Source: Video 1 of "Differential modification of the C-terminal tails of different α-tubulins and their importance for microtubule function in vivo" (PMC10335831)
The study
The authors study the enzyme TTLL5, which adds glutamate side chains to α-tubulin, in fly ovaries and wing nerves. They compare flies with normal, missing, inactive or extra TTLL5 to test what it does in microtubule-based processes.

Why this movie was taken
It is the control (genotype w, two normal copies of TTLL5) for a set of movies of the cytoplasm of living oocytes (ooplasm). Stage 10B egg chambers were dissected into halocarbon oil and imaged with transmitted light (called DIC in the text, bright-field in the methods; 60× objective). There is no fluorescent marker; grey contrast shows the tissue and the vesicles whose movement is followed. Two oocytes are filmed; the first and last frames show different ones, so they apparently play one after the other. The methods give one image every 2 s for 2 min; the printed clock, probably min:s, reads 00:00 in the first frame and 03:00 in the last, and may restart for the second oocyte. No scale bar is visible in these frames.

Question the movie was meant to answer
How, if at all, do vesicles move in the ooplasm of control oocytes, and in what pattern?

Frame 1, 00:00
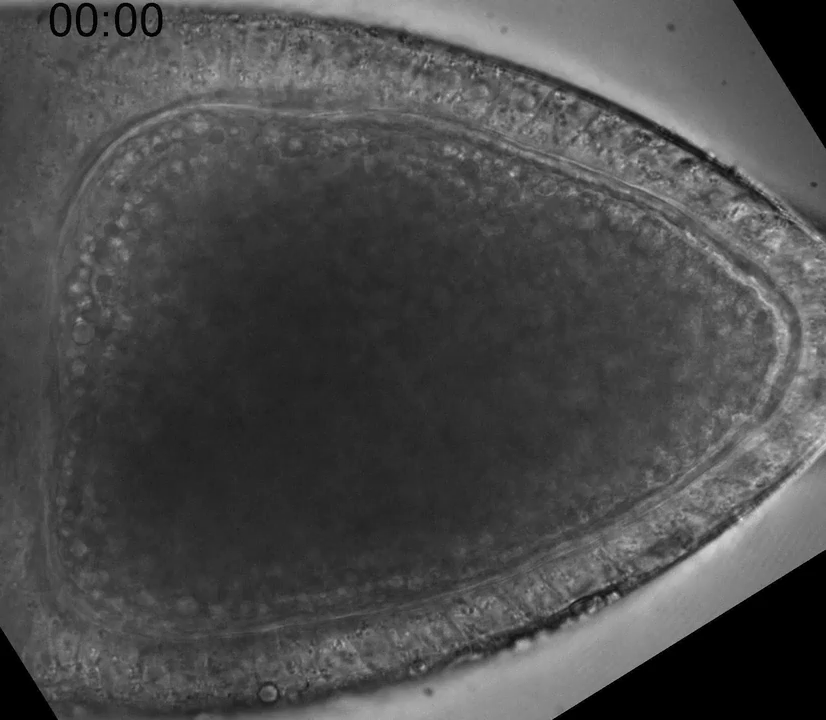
This is a stage 10B egg chamber, in which one large oocyte is being stocked for embryogenesis. Its blunt anterior face meets the nurse cells, its sister germline cells that supply cytoplasm, while tall columnar follicle cells wrap its sides and its tapered posterior. The pale layered band between follicle cells and oocyte probably includes the vitelline envelope they are secreting.

The ooplasm is packed with vesicles, probably mostly yolk granules and lipid droplets. From other work, around this stage a cytoplasmic actin mesh disappears and kinesin-1 begins to drive fast streaming, by carrying cargo along microtubules and sliding microtubules against each other. The moving cytoplasm circulates, mixing nurse-cell contributions and helping to localise posterior determinants. TTLL5 adds glutamates to α-tubulin tails and could therefore tune how motors engage this track; this control shows what vesicles do with normal TTLL5.

The oocyte looks intact and well filled, with a continuous cortex and an unbroken epithelium. Round vesicles of mixed size are distinct beneath the anterior and lateral cortex, whereas the dense, probably yolk-rich centre transmits too little light to resolve them, so motion will be easiest to judge near the periphery. A single frame cannot tell whether streaming is already under way.

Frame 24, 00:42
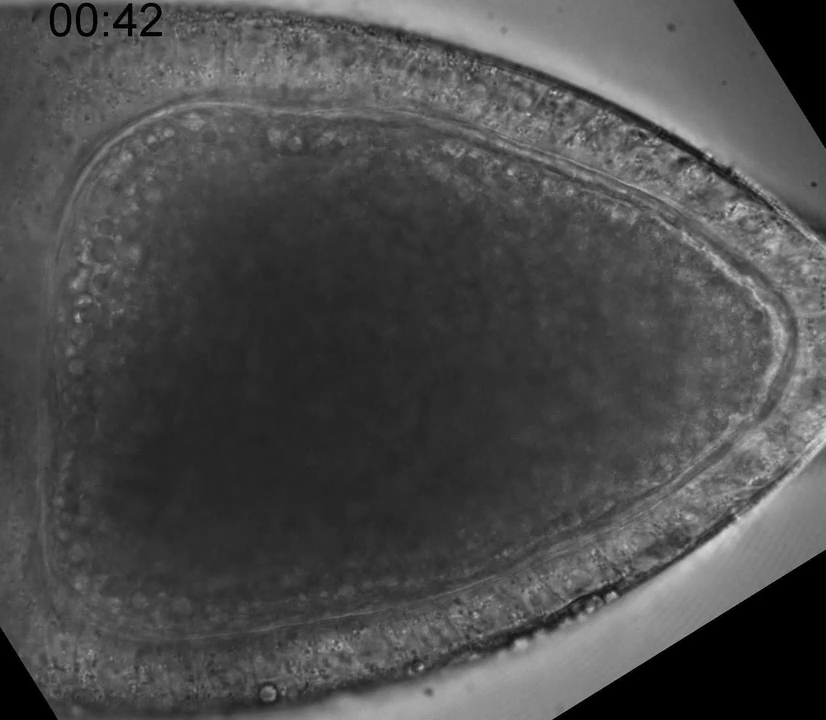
The oocyte is already streaming, and its ooplasm turns as one circuit in the imaged plane. Vesicles just inside the anterior margin run across from one lateral side to the other, follow that side toward the posterior, cross back short of the posterior pole and return forward along the opposite side. They keep this heading throughout these 42 s, while the follicle cells and envelope creep together by only a few thousandths of the oocyte's length, so drift cannot explain it. Ordered, cell-wide flow favours motor-driven forcing over diffusion, probably by kinesin-1 on microtubules, with neighbouring vesicles dragged along by the fluid.

Speed depends on place. The anterior stream covers about 0.2% of the oocyte's length per second, roughly 0.3 µm/s if the oocyte is about 150 µm long, as reported for stage 10B (PMC13622435). Close to the posterior pole the ooplasm moves several times more slowly. The bright vesicles under the anterior cortex, including a round one near the anterolateral cortex, hardly move. Fast and nearly still ooplasm therefore lie side by side; cortical drag or tethering to actin could hold the outer layer.

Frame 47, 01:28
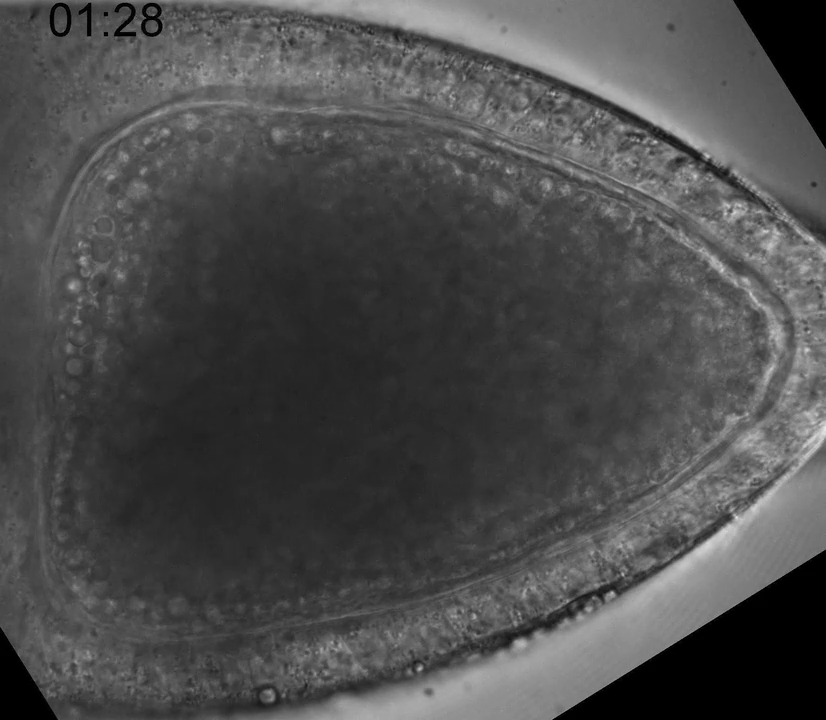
The oocyte keeps the same circuit running for another 46 s, which points to continuous forcing, probably by kinesin-1, rather than a brief twitch. The ooplasm flows in the same directions as before at nearly every place, and the anterior stream holds about 0.2% of the oocyte's length per second without a pause. The whole chamber jolts slightly at about 00:52, probably with a small change of focus. Distinct round vesicles that now lie under one lateral cortex, where none were clear at 00:42, may have come into focus then, or been carried in.

The cortex itself does not flow: the wrinkled inner edge at the posterior keeps its folds, and the ooplasm next to it only creeps. From other work, some microtubules are anchored at the cortex and motors push cytoplasm along them, so force can stir the interior without dragging the shell (PMC13622435).

The still belt under the anterior cortex persists. A round vesicle and large, ring-like vesicles there stay almost in place, although the fastest stream passes within a few vesicle widths of them. The anterior is therefore not a slow region; only its outermost layer is held, by cortical drag or tethering.

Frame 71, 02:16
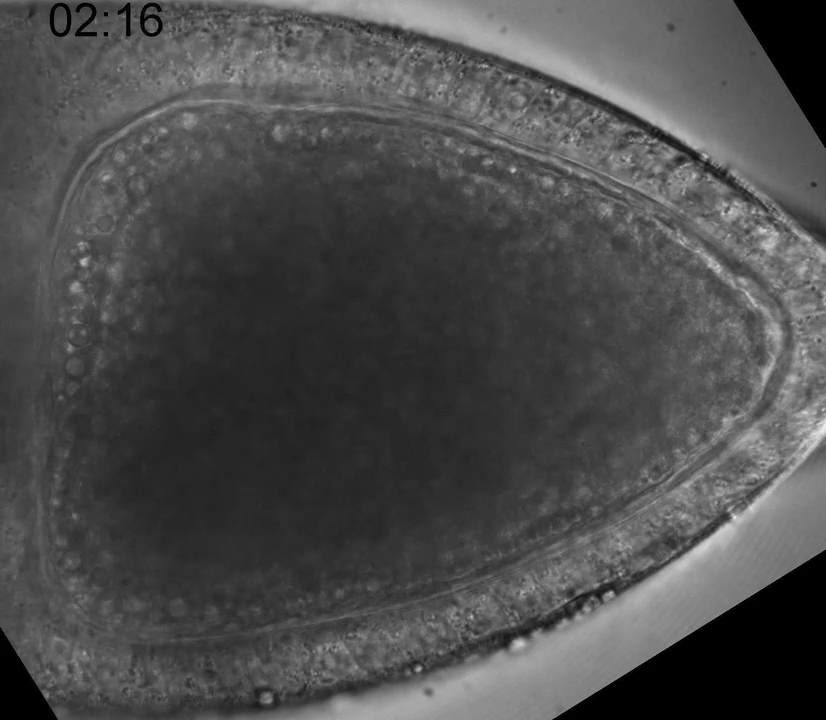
The oocyte is still streaming along the same circuit, with no slowing over these 48 s. The stream along the lateral side that leads toward the posterior even runs about a fifth faster than in the first 42 s, at about 0.2% of the oocyte's length per second, whereas the anterior stream stays almost constant. Force production therefore looks sustained, consistent with kinesin-1 working continuously on microtubules; the lateral rise could reflect stronger forcing there or a slightly different focal plane.

The contrast between the anterior belt and its neighbour stays sharp. A round vesicle close to the anterior cortex and a large ring-like vesicle nearby keep nearly the same places throughout, although a neighbour of the ring fades from view, while vesicles just inside them stream past. Long residence beside such fast cytoplasm suggests a sheltered layer, where drag from the stationary cortex or tethering to actin probably limits movement.

Round vesicles also become clearer along one posterolateral margin by 01:46. Those against the cortex mostly hold their places, whereas those deeper in are carried forward in the returning stream. Near the posterior pole itself the ooplasm moves slowly, perhaps because flow turns the corner before reaching the tapered end.

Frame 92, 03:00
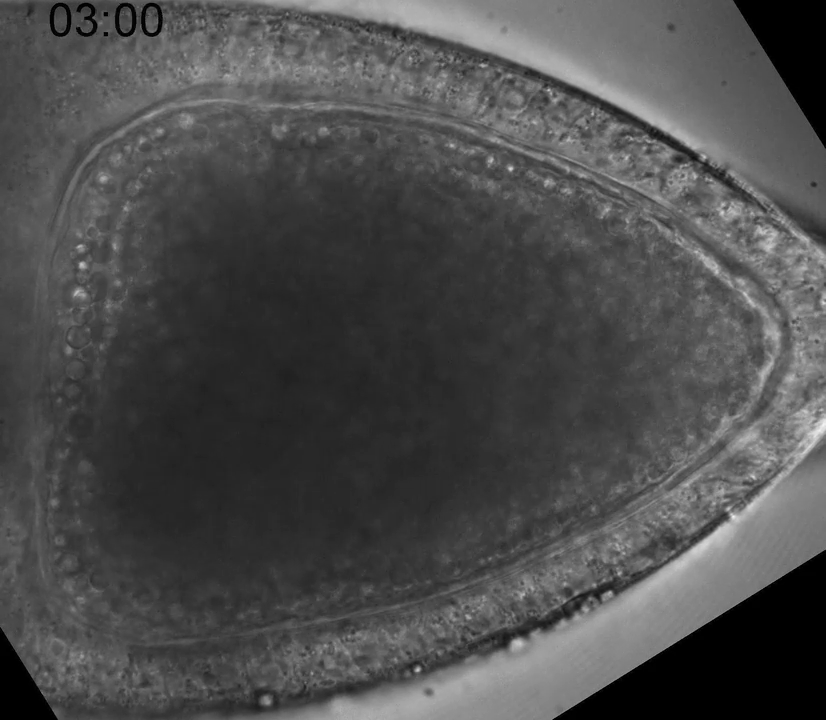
The oocyte keeps its circuit turning to the end of the recording. Over these 44 s the ooplasm still crosses inside the anterior margin, runs toward the posterior along one side and returns along the other, at speeds like those of the previous interval. Flow in one heading without a visible pause fits continued kinesin-1 activity on microtubules, though this unlabelled movie cannot identify the motor.

The still layer lines more than the anterior. The large ring-like vesicle remains beside the anterior cortex, and several round vesicles along one lateral cortex also nearly keep their places while the stream passes just inside them. On the opposite posterolateral side some round vesicles fade, but at least one holds its position at the cortex, so loss of focus is a likely reason for the fading. Cortical drag or actin tethering could shelter these vesicles. Their layer is only about 5 to 9 µm deep along the anterior and lateral sides if the oocyte is about 150 µm long; near the posterior pole the slow zone is about twice as deep.

This control therefore shows sustained circulation inside a still rim. TTLL5's contribution can be judged only against the mutant and overexpression movies.

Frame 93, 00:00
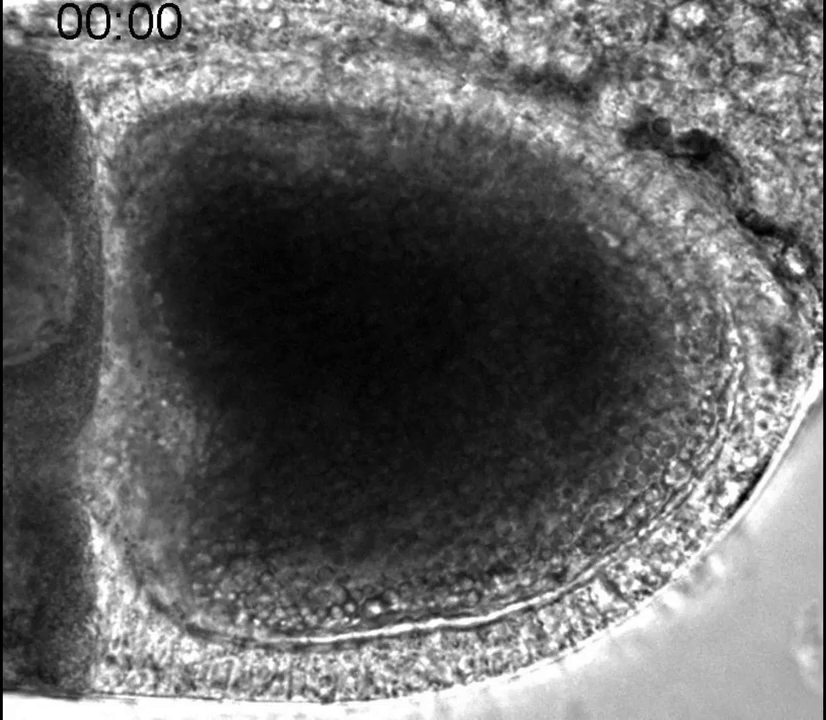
This is a second control oocyte, so its differences from the first are variation between egg chambers and focal planes, not changes over time. Its germline neighbours are now visible: large nurse cells abut the anterior end, one with a big rounded nucleus, as expected of polyploid cells making RNA and protein for the oocyte. The pale tissue between them and the dark ooplasm may include centripetal follicle cells, which in other work move inward at stage 10B to cover the oocyte's anterior, or yolk-poor anterior ooplasm.

Closely packed round vesicles, probably yolk granules and lipid droplets, lie beneath the lateral and posterior cortex, next to a columnar follicular epithelium. They are clearer here than in the first oocyte, so this margin should be a better place to judge the direction of flow. A single frame cannot show whether this oocyte is streaming; sustained motion would show that the first oocyte's behaviour was not peculiar to it.

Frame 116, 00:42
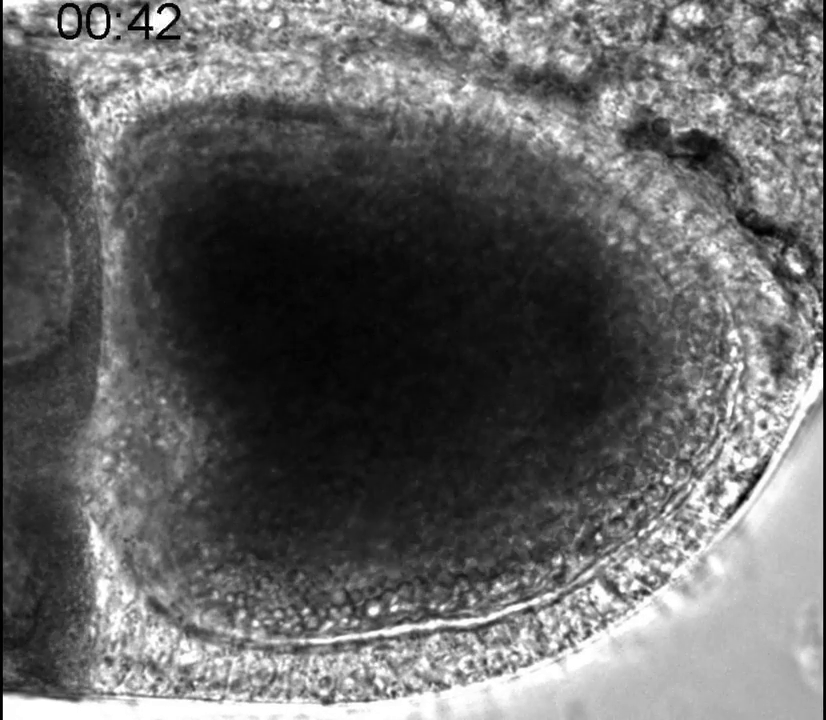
This second oocyte is streaming too, so sustained, directed ooplasmic motion is not peculiar to the first. Vesicles along the clearest lateral margin move toward the posterior, turn across the oocyte inside the posterior end and then head back toward the anterior through the dark interior. The posterolateral stream covers about 0.13% of the oocyte's length per second, roughly 0.2 µm/s if the oocyte is about 150 µm long, so it is slower than the first oocyte's fastest stream. The follicle cells, envelope and nurse-cell nucleus stay nearly put. Directed movement confined to the oocyte again fits continuous motor forcing, probably kinesin-1 on microtubules, with crowded vesicles carried along in the fluid; some may also pass through the focal plane.

The cortex again has a still layer beside it: one bright vesicle just under the lateral cortex keeps nearly the same place throughout, while vesicles deeper in are carried past. Drag from the stationary cortex or actin tethering could hold it back.

Only part of a circuit is visible here. No return flow along the anterior margin can be made out, either because it is slow there or because it runs outside this focal plane.

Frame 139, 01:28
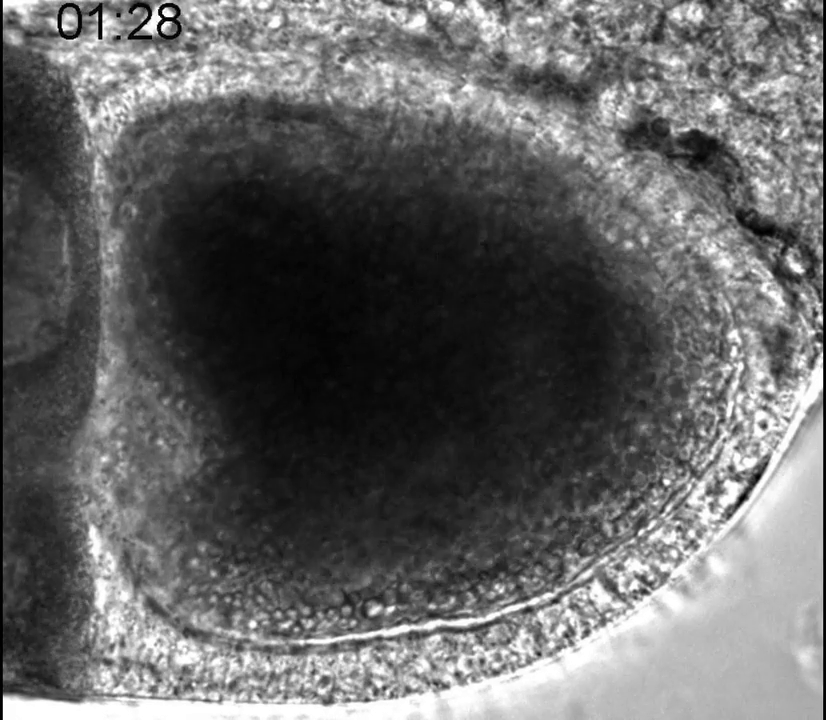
The second oocyte keeps the same stream going for another 46 s. Vesicles still run toward the posterior along the lateral margin, cross inside the posterior end and return through the interior, and the posterolateral stream is if anything slightly faster, at about 0.16% of the oocyte's length per second. The nurse-cell nucleus, envelope and follicle cells hold position apart from a slight drift. Unbroken flow in one heading again fits continuous motor forcing, probably by kinesin-1 on microtubules.

The bright vesicle under the lateral cortex has now stayed almost in place since 00:00, although vesicles deeper in are replaced around it. Such long residence makes a chance pause less likely and favours drag near the stationary cortex or tethering to actin, which this movie cannot separate.

Honeycomb-like packing comes and goes toward the posterior as vesicles pass, so it probably reflects crowding in the moving ooplasm rather than a fixed lattice. The dense core does not stand apart from this flow: the yolk-rich interior moves as part of the circuit, although the outline of the dark region changes little, as expected if yolk circulates within it.

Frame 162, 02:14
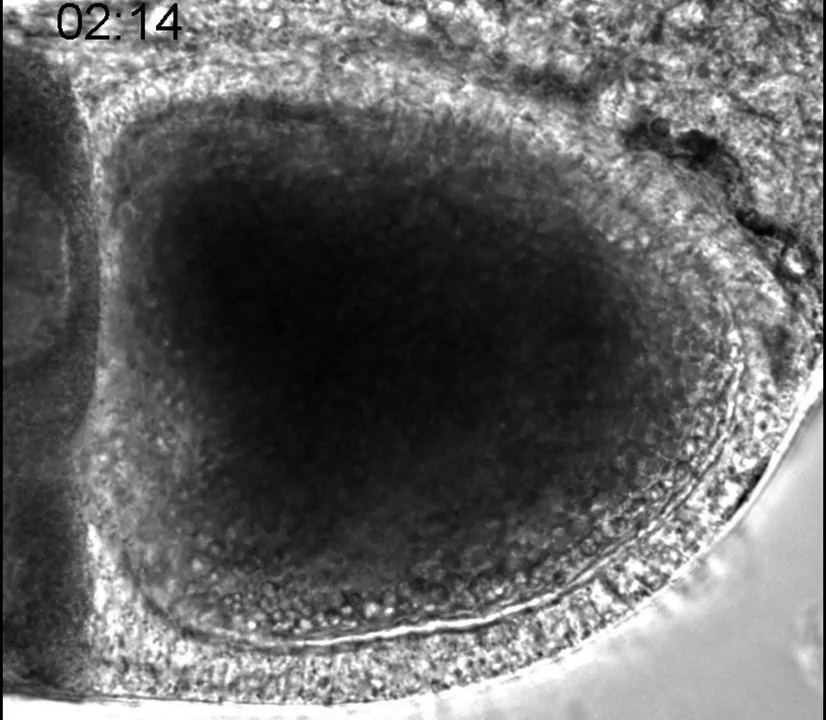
The second oocyte is still streaming along the same path, with no visible pause over these 46 s. The ooplasm inside the posterolateral margin moves toward the posterior and turns back through the interior at about the earlier speed, while the nurse-cell nucleus, envelope and follicle cells stay nearly put. Sustained motor forcing, probably by kinesin-1, remains the best explanation.

The pale anterior region beside the nurse cells takes little part. Most small vesicles in it keep their places, and only its inner margin, where it meets the dense core, shows slow movement. That margin is therefore probably ooplasm. The still outer part could be yolk-poor ooplasm sheltered from the stream, or centripetal follicle cells lying at or near this focal plane, and their stillness does not decide between them.

The bright vesicle under the lateral cortex still barely moves, now for more than two minutes, and a ring-like vesicle near the anterolateral corner also nearly keeps its place. As in the first oocyte, a still layer beside the cortex coexists with directed flow inside it, so this layering appears in both controls.

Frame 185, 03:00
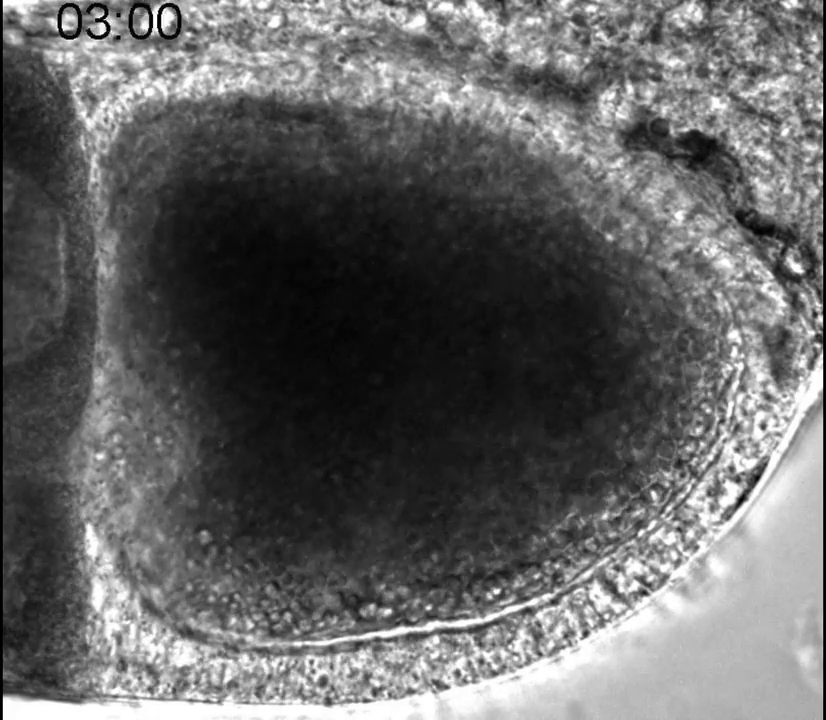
The second oocyte streams to the end of its recording, and the motion is layered. Round vesicles in the row against the posterolateral cortex hold nearly the same places, while the ooplasm just inside them is carried toward the posterior and then back through the interior. Mobility rises from almost nothing to the full stream within one or two vesicle widths, which fits cortical drag or tethering beside cytoplasm driven continuously, probably by kinesin-1. The posterolateral stream is about a third slower in the last 20 s, but flow deeper in the posterior is not, so any slackening is local.

The held vesicles are not unchanging. The bright lateral vesicle creeps slightly, loses its compact form and is dim by 03:00. The anterolateral ring also grows faint, but its outline can still be made out in the same place, so it probably slipped partly out of focus rather than left. Another round vesicle near the opposite anterolateral corner stays put from about 02:22.

Both controls thus show sustained, directed flow inside a still cortical layer. The first completes a circuit in the imaged plane, whereas the second shows only part of one. Any TTLL5 effect needs the mutant movies.

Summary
A stage 10B oocyte must mix its yolk with cytoplasm from the nurse cells. From other work, kinesin-1 drives this streaming by carrying cargo and sliding microtubules (PMC7112953), once a cytoplasmic actin mesh begins to disappear (PMC2034408). Neither motor nor microtubules are visible here.

In the first oocyte (first 00:00–03:00), the ooplasm turned as one circuit: across just inside the anterior margin, toward the posterior along one side, back across short of the posterior pole and forward along the other side. The anterior stream was fastest, at about 0.2% of the oocyte's length per second (roughly 0.3 µm/s for a 150 µm oocyte). The ooplasm near the posterior pole only crept. Vesicles against the anterior and lateral cortex stayed almost still.

The second oocyte (clock restarted, 00:00–03:00) also streamed throughout, toward the posterior along its clearest lateral margin, across inside the posterior end and back through the interior. Its pale anterior region hardly moved, except at its inner margin. A bright vesicle under the lateral cortex held its place from 00:00 to about 02:14, then crept and dimmed. Both oocytes therefore kept a still shell and a still cortical layer around a directed stream.

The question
Answered for these two oocytes. Vesicles in control oocytes move continuously and in a consistent direction from 00:00 to 03:00, inside an egg chamber that barely drifts. Flow headings hardly changed between the quarters of either recording. The first oocyte shows a closed, cell-wide circuit in the imaged plane. The second shows the lateral, posterior and interior legs of one, but no return along the anterior.

What stays open is the flow in three dimensions, since some vesicles probably cross the focal plane, and the motor, which is unlabelled. In the companion Videos 2 and 3 (TTLL5 mutants), motion in the central ooplasm is several times slower and forms no clear circuit in any of the four oocytes. This suggests that TTLL5 supports streaming, but so few oocytes, whose exact stages may differ, cannot settle it.

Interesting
1. In both oocytes speed jumps from nearly zero to full stream within one or two vesicle widths of the cortical vesicles. In the first, the still layer is about 5 to 9 µm deep along the anterior and lateral sides, if the oocyte is 150 µm long. In other work, aligned microtubules emanating from the cortex lie about 5 to 10 µm from it (PMC13622435), so these vesicles could be caught in that bed, tethered to actin or merely slowed by drag. I am sure of the step, unsure of the cause. Imaging vesicles with labelled microtubules and cortical actin, and mild disruption of each, could separate these.

2. The first oocyte's circuit lies in a plane that contains the long axis. Elsewhere, streaming in late oocytes mostly turns around the long axis, and movies with a visible vortex were set aside as exceptions (PMC13622435). The axis of flow may vary between oocytes or over time, or this may be a local part of a more complex flow. The circuit is clear, its three-dimensional form a guess. Longer imaging at several depths would test it.

3. The first oocyte's posterior pole, where determinants accumulate, sits in its slowest ooplasm. The tapered end may simply lie outside the vortex, or cortical microtubules may be sparse there. Slow flow might help anchored RNA resist shear. I am fairly sure of the slow zone, unsure of its cause or use. Imaging microtubules and oskar RNA together with the flow would test it.

